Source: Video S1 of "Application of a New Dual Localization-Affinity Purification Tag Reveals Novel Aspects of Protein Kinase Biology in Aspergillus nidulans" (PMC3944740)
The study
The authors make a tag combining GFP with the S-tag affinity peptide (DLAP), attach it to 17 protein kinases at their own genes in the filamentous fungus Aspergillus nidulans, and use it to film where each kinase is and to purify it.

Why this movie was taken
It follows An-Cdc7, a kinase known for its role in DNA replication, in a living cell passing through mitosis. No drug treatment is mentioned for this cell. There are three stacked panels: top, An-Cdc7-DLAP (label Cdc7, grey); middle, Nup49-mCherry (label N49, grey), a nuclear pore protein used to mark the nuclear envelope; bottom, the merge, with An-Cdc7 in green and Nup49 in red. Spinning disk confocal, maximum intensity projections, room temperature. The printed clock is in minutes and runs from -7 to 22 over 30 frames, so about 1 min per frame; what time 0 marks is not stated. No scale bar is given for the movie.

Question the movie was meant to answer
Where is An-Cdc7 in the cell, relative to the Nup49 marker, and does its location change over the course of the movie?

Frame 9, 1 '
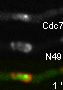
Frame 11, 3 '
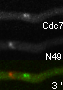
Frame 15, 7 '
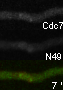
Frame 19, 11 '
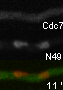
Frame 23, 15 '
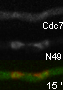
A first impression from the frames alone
An-Cdc7 leaves the foci abruptly as their separation pauses and before the daughters jump apart. Seen: both foci are distinct at 6, weak and hazy at 7, and mostly gone at 8. Their separation grows at each step from 3 to 6, stalls at 7, and the Nup49-marked daughters are much farther apart at 8. The cytoplasm does not dim in parallel, so bleaching is a poor explanation. Inference: release may be a switch tied to anaphase or mitotic exit, such as dephosphorylation or loss of a Dbf4-like partner.

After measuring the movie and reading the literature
Cdc7 fades from spindle poles late in mitosis
In a dividing fungal nucleus the DNA-replication kinase Cdc7 fades from the two spindle poles over about three minutes as the poles move apart and a nuclear pore protein begins to return, which the source paper already describes.

What these data cannot test comes first: the movie has no chromatin, kinetochore or pole marker, so release cannot be timed against anaphase; sampling is one minute; and it is one cell.

An-Cdc7, known for starting DNA replication, moves in mitosis from the whole nucleus to the spindle poles. The first reader saw both polar foci vanish between 6' and 8' as separation paused, and proposed a switch at anaphase or mitotic exit.

The loss is real. Summed focus amplitude holds near 150-175 from 2' to 5', then is 134 at 6' and 71 at 7'. Excess light over the whole nuclear span falls 2539, 1689, 811, 400 from 5' to 8', so the signal is not merely blurred. Cytoplasm is flat, and planted spots as strong as the 7' foci are always recoverable.

The wording is too strong. The loss takes about three intervals, and two faint spots at 8' (24 and 20, against 11-16 in later focus-free frames) may be remnants. My first report said nothing stood out at 8'; its null had been inflated by the printed label. Separation does not stall: steps are 2.1, 2.3, 2.4, 1.3 pixels. The jump is measured on Nup49 masses, not on the foci. Among four GCP3 pole pairs in Video S4, two slow for one interval and one of those then jumps, so the pause is neither rare nor consistent. Nup49 is already slightly up at 6'-7', so fading overlaps the start of its return.

Printed figures add two cells. In Fig S3A, GCP3-marked poles stay sharp while An-Cdc7 fades over several frames, and then speed apart (by eye). In Fig 8C, An-Cdc7 stays on unseparated poles throughout checkpoint arrest and goes about when Nup49 returns. Thus 3 of 3 cells lose An-Cdc7 from poles late in mitosis, and 0 of 3 lose it in one frame. In that one arrested cell release happened without pole separation, which supports mitotic exit over spindle elongation; the cause (Dbf4 destruction, lower Cdk1 activity, or loss of an anchor) is untested. Dbf4 loss from anaphase is known in budding yeast, and NimX also disperses at exit.

The finding is in the source paper: text and Fig 8A legend say An-Cdc7 disperses from the poles before Nup49 reassembles, citing this movie. New here are only numbers for one cell. Imaging An-Cdc7 with GCP3 and Ndc80 every 5-10 s in many cells would settle whether a sharp step exists.

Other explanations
1) Bleaching: against - flat cytoplasm, amplitude plateau 2'-5', and pole signal that lasts through a long arrest (Fig 8C). Not excluded as a contributor to S3A's fade. 5% as main cause.
2) Out of focus or motion blur at anaphase: for - a free-width fit gives wide spots at 7' (2.9 v. 1.2 px) with no fall in fitted flux (1211 at 6', 2436 at 7'). Against - fixed apertures, even the whole nuclear span, lose half the light 6' to 7' (1689 to 811), so the wide fit had absorbed background; images are maximum projections; both foci fade together. 5% as whole cause, 25% as contributor to the 7' haze.
3) Destruction of NimO(Dbf4) by the APC/C: for - known for yeast Dbf4. Untested here; about 30%.
4) Falling Cdk1 activity or dephosphorylation: for - NimX also disperses at exit. Untested; about 30%. The movie cannot separate 3 from 4, or from loss of a checkpoint-dependent anchor.
5) The 'pause' is a special landmark: in Video S4, 4 GCP3 pole pairs tracked; steps L 3.6, 2.0, 2.8, 3.7; A 5.9, 5.5, 7.3, 6.8, 2.1; B 3.5, 1.7, 9.7, 14.7, 2.8; D 2.9, 4.3, 8.6, 19.7. A comparable one-interval early slowing occurs in 2 of 4 and is followed by a jump in 1 of 4. It is therefore neither unusual nor consistent. 10% for a meaningful pause.

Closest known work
PMC3944740 (source; opened) is nearest: same cell, same release, same order relative to Nup49, plus checkpoint arrest. Left as new: only the amplitude and separation numbers from this one cell. PMC3679449 (passages opened): budding yeast; nuclear Dbf4 falls from anaphase to telophase (stated there as data not shown) and a small DDK pool is on kinetochores from telophase; different structure and direction. PMC13291351 (passages opened): review; Dbf4 degraded in anaphase by APC/C; the passages returned say nothing of release from poles in Aspergillus. No other paper opened.

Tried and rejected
Bleaching; repeated frames; missed detection at 8' (planted spots). First peak script crashed. Difference-of-Gaussians peaks replaced by fits. Free-width fit at 7' suggested no loss of flux; rejected because fixed apertures lose about half. Null spots in a check contaminated by the printed label; redone with a mask. Automatic S4 peak list has noise peaks; bright pairs were checked by eye and re-measured; pair D after 6' has an uncertain link (one negative step) and was not used. S2 and S3 viewed: no An-Cdc7 in either. S3A distances and intensities are by eye only.

